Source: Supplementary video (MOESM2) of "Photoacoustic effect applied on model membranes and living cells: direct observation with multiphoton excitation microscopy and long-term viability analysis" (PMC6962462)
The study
The authors irradiate carbon nanoparticles (cNP) with pulsed infrared laser light next to liposomes or suspended Chinese hamster ovary (CHO-K1) cells, and test how this photoacoustic treatment affects membranes and cell viability.

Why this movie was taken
To watch living cells during irradiation. CHO cells in suspension were loaded beforehand with calcein (green, a water-soluble dye; collected at 515 nm), washed, and placed on a confocal microscope with a 63x water objective. A femtosecond laser at 1000 nm irradiated them for 120 s during recording. Samples with fresh cNP and controls without cNP were filmed; the file is not labelled, but this is probably the sample with cNP. Single panel, green channel only, 512 x 512 pixels, 32 frames; no clock or scale bar is visible. Frame interval is not stated. The black bands in the last frame are not explained.

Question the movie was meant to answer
How, if at all, does the calcein signal of the cells behave during infrared irradiation?

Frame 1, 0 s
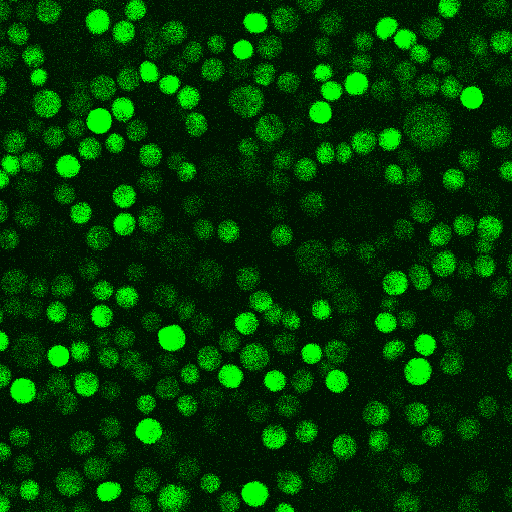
These CHO-K1 cells have been taken off their substrate, so without adhesions to pull against, cortical actomyosin tension rounds each one into a near-sphere. Each cell is bounded by a lipid bilayer that a charged, water-soluble dye such as calcein crosses very poorly. Calcein therefore reports containment: an intact membrane holds it in, while a pore large enough would let it diffuse out into the medium, probably within seconds to minutes depending on pore size and resealing. The experiment asks whether pressure waves from laser-heated carbon nanoparticles, which are probably present but not visible here, open such pores.

At this first frame the cells are holding their dye: calcein fills whole cell profiles, nuclear region included as expected for a small soluble molecule, and the medium between them stays dark. The cells differ widely in brightness, from saturated to barely above background. Uneven loading or earlier leakage probably contributes, but cells lying above or below the focal plane also look faint. A few unusually large, dim cells may be swollen, with diluted dye, or simply large or polyploid; one frame cannot say. Later dimming could mean leakage, bleaching or drift out of focus, and in saturated cells a small loss would go unseen.

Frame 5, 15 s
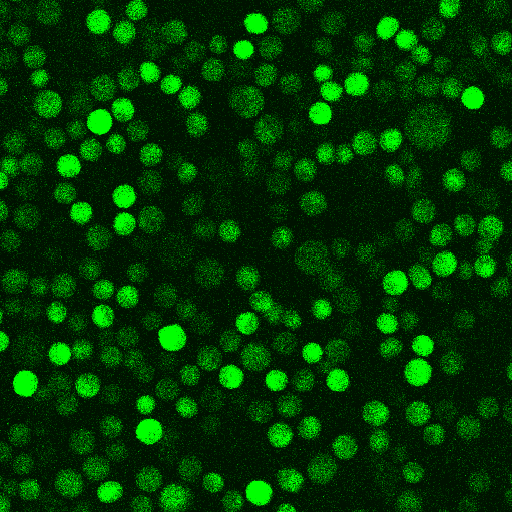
The CHO-K1 cells are keeping most of their calcein through these first 15 s, with a typical cell still at about 95% of its starting signal, so there is no sign of widespread large pores. The first individual losses have begun, though: a small bright cell at the upper left edge loses about 40% of its signal without moving, and another small cell nearby loses about a fifth. No cell empties abruptly, no halo of dye appears around any cell, and profiles stay round and nearly the same size, including the large dim ones, which argues against rapid swelling or lysis. A halo would be a weak test, because escaping dye dilutes quickly into the medium.

Several cells that were saturated now show graded signal, so dye or excitation is falling there too; bleaching or slow leakage could both do this. A few dim cells instead brighten a little, which fits unattached cells shifting through the focal plane rather than gaining dye. Lacking adhesions, cells also move individually: one bright cell near the edge shifts mostly in the first 4 s and then nearly stops, while most neighbours barely move. Local flow or settling is the likely cause; nothing here ties the motion to photoacoustic pressure.

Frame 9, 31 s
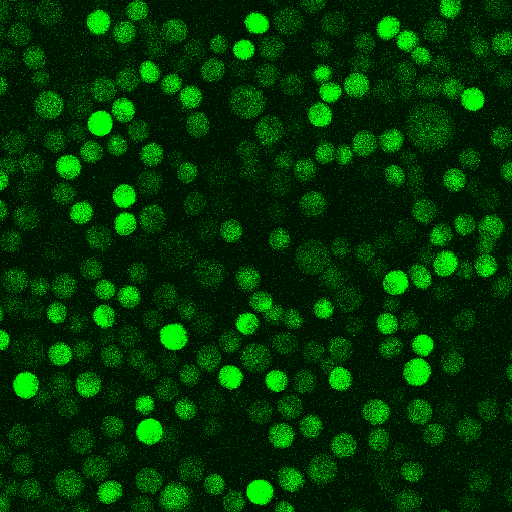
Calcein is now falling across much of the CHO-K1 population, and a few cells are probably losing their membrane barrier outright. The typical cell is down to about 80% of its starting signal, and four in ten have lost more than a quarter. In the companion recording, which is unlabelled but probably the particle-free control, almost no cell has lost that much by this time.

The clearest case is a bright cell below the centre: it is still bright at 19 s, then loses about 80% of its signal by 31 s. The dim cell touching it barely changes, and the bright cell just below loses little more than a tenth. The small cell at the upper left edge that began fading early and its small neighbour have each lost about three quarters.

Cells under the same scan should bleach at similar rates, so bleaching explains this spread poorly. Defocus is not excluded for single cells, but the clearest cell keeps its place and does not shrink as it fades. Calcein should mix through a cell this size within about a second, so an even fade lasting over 10 s suggests that escape through small or few pores is the slow step, with no bursting. Photoacoustic pressure could open such pores, but already weakened cells might also leak.

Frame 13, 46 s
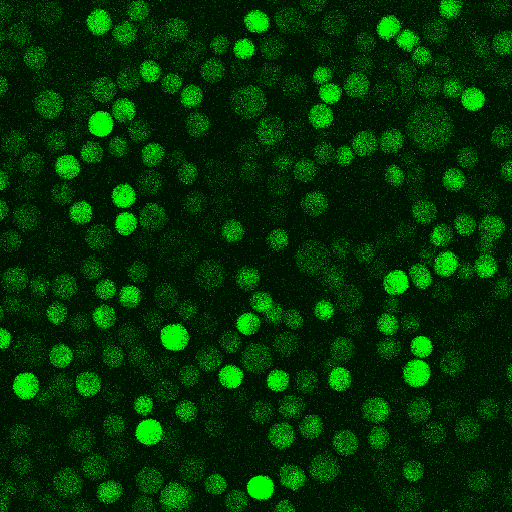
The CHO-K1 population is leaking more widely, and the cells that lose dye are also taking on water. A typical cell is now at about 70% of its starting signal, and one in five has lost more than half. Cells that started below saturation are on average about 6-7% wider than at the start, roughly a fifth more volume if they remain spheres, while the best retainers have widened by about 2% at most. Pores that pass calcein would also let small ions in, and the proteins trapped inside would then draw water after them. That dilutes the dye, so part of the dimming is dilution. Neither bleaching nor sinking out of focus would widen a cell as it dims. No cell bursts, and the saturated cells remain bright, though saturation would hide a modest loss.

A few individuals empty almost completely. The faint cell below the centre, the one that faded earlier, drops to near background by about 39 s and does not refill. A pore that resealed early would have trapped some dye, so its barrier probably stayed open. The bright cell just below it barely changes.

One bright cell near the lower edge drifts about a sixth of its width, more than its neighbours, as an unattached cell can.

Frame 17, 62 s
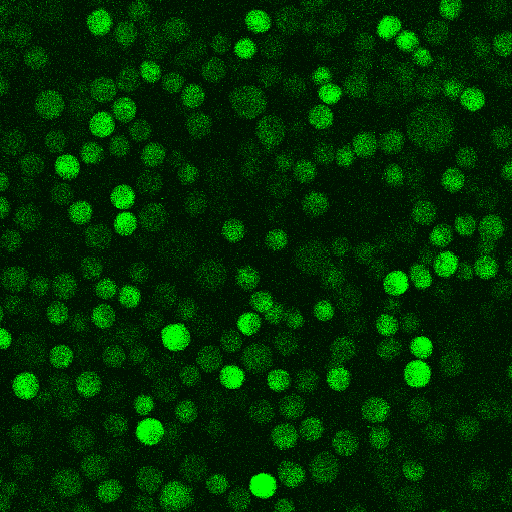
Calcein loss and slow swelling continue through the CHO-K1 population: the typical cell is now near 60% of its starting signal, about a third have lost more than half, and cells that started unsaturated are about 9% wider than at the start. The largest dim cell dims too and now spreads several per cent wider, which fits water entry.

A once-saturated cell beside a chain of three bright cells in the upper part of the field shows the leak well. It has been fading steadily since about 19 s and in this interval drops from under half to about a quarter of its starting signal, and its disc has widened as it faded. Two of the three cells in the chain change little, while the third loses about a fifth. That selectivity and widening fit a slow leak better than bleaching or sinking.

A formerly saturated cell in the upper left falls step by step to a graded signal without moving, while a touching pair of bright cells below it dims only slightly. Because saturation hid any earlier loss, its decline may have begun before it became visible.

No cell bursts. The rate of loss still differs from cell to cell, as expected if membranes differ in weakness or local exposure to particles; the particles themselves are not visible here.

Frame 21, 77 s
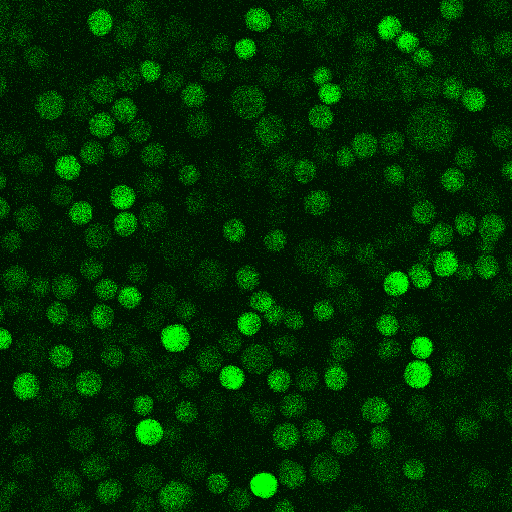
The slow leak goes on in most CHO-K1 cells: the typical cell is down to about half its starting signal, and fewer than one in five keep more than 80%. The formerly saturated cell in the upper left is now clearly among the losers. It falls in small steps to a moderate signal while keeping its place, and the cell touching it dims too. Bright cells a few diameters away lose much less, so bleaching alone explains the contrast poorly. In the companion recording, probably the particle-free control, the typical cell stays above 90%, which suggests bleaching is small if the illumination was the same. A continued decline with no plateau suggests that pores have not fully resealed or that new ones keep opening.

Several already dim cells, mainly in the upper half, also weaken, and one or two come close to background. Some lie beside cells that stay bright. For any single dim cell a small shift in depth could do the same, but shifts in depth should brighten some cells too, and almost none brighten now.

No cell bursts or empties suddenly. Cells that started unsaturated are about 10% wider than at the start, close to a third more volume if they are spheres, so the membrane failure is gradual and accompanied by swelling, but not lytic.

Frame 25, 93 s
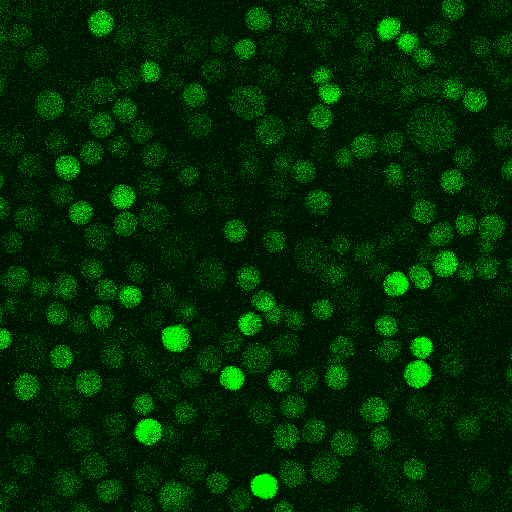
By now three in five CHO-K1 cells have lost more than half of their starting calcein signal, and the losses still vary from cell to cell. In the touching pair below the formerly saturated upper-left cell, the lower cell, already weakening since about 65 s, falls to about half of its 77 s signal while its partner stays bright. Such close neighbours should bleach at similar rates, so a slow leak fits better, although a shift in depth is not excluded. The formerly saturated cell itself keeps weakening, with no plateau to suggest full resealing.

Two bright cells lying close together near the upper edge each lose over a third of their signal in these 16 s, keeping their places, and so does a large, formerly saturated cell near the lower left edge. The similar timing of the upper two could reflect shared local exposure to particles, local movement in depth or chance; with no particles visible, the movie cannot decide.

A handful of cells, mostly in the lower half, stay near full brightness, which shows that the excitation and detection are not simply failing. Leaking cells remain about 10% wider than at the start, so they hold their gained water without bursting: the damage still looks gradual and non-lytic.

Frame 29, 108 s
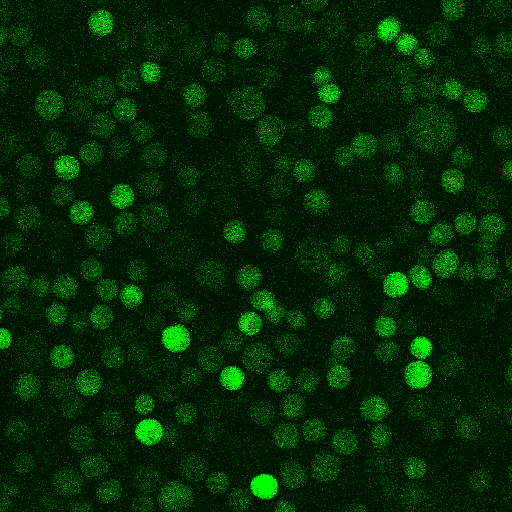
Calcein keeps leaking from CHO-K1 cells that had already begun to fade, though the typical cell now loses more slowly, reaching about 40% of its starting signal, and none bursts. Part of the slowing is expected as the gradient driving dye out shrinks; partial resealing could add to it. In the touching pair in the upper left, the lower cell weakens from moderate to dim while its partner remains bright. That widening difference fits an open, slow escape path better than bleaching, though sinking out of focus is still possible.

The two fading cells near the upper edge now diverge. The one nearer the edge falls gradually to a dim disc and loses about half its remaining signal, while the other loses less. This weakens the idea of equal shared exposure; different pore sizes or resealing could explain it, as could individual shifts in depth.

A few of the brightest cells still hold abundant calcein. Cells that started unsaturated are now about 11-12% wider than at the start, so their gain in volume, and the dilution of dye that comes with it, has nearly levelled off. Barrier failure therefore remains graded and swollen rather than lytic.

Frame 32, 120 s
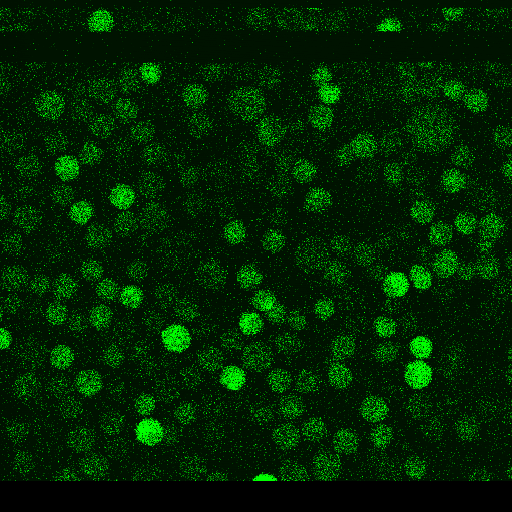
The CHO-K1 cells reach the end of the 120 s irradiation as unburst, round bodies, but most have lost much of their dye. By 116 s about two thirds have lost more than half of their starting calcein signal, and only about one in fourteen keeps more than 80%. From 108 to 116 s the loss is small in most cells, partly a slight common dip that could be a change in detection, while a few cells already leaking, such as those near the lower left and upper edges, weaken further. Cells that started unsaturated remain about 11% wider than at the start, so swelling persists without rupture.

The last frame is grainier and partly blank, probably from an interrupted scan, so its brightness cannot be compared with earlier frames, and cells cut off by the bands have not lysed. It does show the remaining cells in the same places.

Overall, calcein loss is widespread, graded and staggered, with water entry alongside it. In the companion recording, probably the particle-free control, the typical cell still holds about 90% of its signal and keeps its size. That contrast fits particle-dependent leakage, but neither file is labelled and the light doses are not shown to match. Neither lost nor retained dye establishes long-term survival.

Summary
The CHO-K1 membrane holds calcein inside the rounded cell; a sufficiently large pore would let it escape. Cells start filled to very different levels in dark medium (0 s). At 15 s the typical cell still has about 95% of its signal, but a few small cells are already fading. The loss then spreads: the typical cell is near 80% at 31 s, 60% at 62 s, 45% at 93 s and just under 40% at 116 s, when about two thirds of cells have lost more than half. Rates differ widely. A bright cell below the centre loses most of its dye over 19-31 s and nears background by about 39 s; one beside a bright chain fades steadily from about 19 s to a quarter by 62 s; a saturated upper-left cell declines visibly from about 54-58 s; the lower cell of the touching pair below it fades from about 65 s while its partner stays bright. A few cells keep nearly all their signal. Cells that lose dye also widen, by about 10% on average, and none bursts. The 120 s scan is grainy and incomplete, but the cells are still in place.

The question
Largely answered for this sample. During the 120 s, calcein falls gradually in most cells, at different times and rates, and leaking cells swell. Comparing 0, 31, 62 and 93 s shows this best. In the other recording of this study, probably the particle-free control, the typical cell keeps about 90% and its size, and no cell loses half. If both received the same light, bleaching is therefore minor here and leakage is the main cause, with dilution by water entry adding to the dimming. The cause is still inferred: neither file is labelled, no particles are visible, there is no unirradiated baseline, settings may differ and depth is not tracked. Saturation hides early losses in the brightest cells.

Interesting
1. Cells widen as they dim, and the best retainers hardly do. A 10% gain in width is about a third more volume in a sphere. Swelling by colloid-osmotic water uptake is known after other kinds of membrane poration [PMC7247012] and fits here; flattening of the cell could mimic it. Fairly sure of the widening, moderately sure of the cause. Test with z-stacks, and with an impermeant sugar outside to block swelling.

2. Strong fading starts at different times in different cells, even touching ones. Pores may open by chance, or depend on nearby particles or existing weakness. Sure of the staggering, unsure of the cause. Test by imaging particles and a membrane-impermeant dye together, with and without cNP.

3. A few cells empty almost completely within tens of seconds, while most lose dye slowly over two minutes. After gold-nanoparticle optoporation of HeLa cells, resealing took about 29-164 s, longer at higher light dose [PMC10308995], so slow losers may have few or small pores still open under continued irradiation. Moderate confidence. Test with dextrans of several sizes and by stopping the laser midway to see whether loss stops.

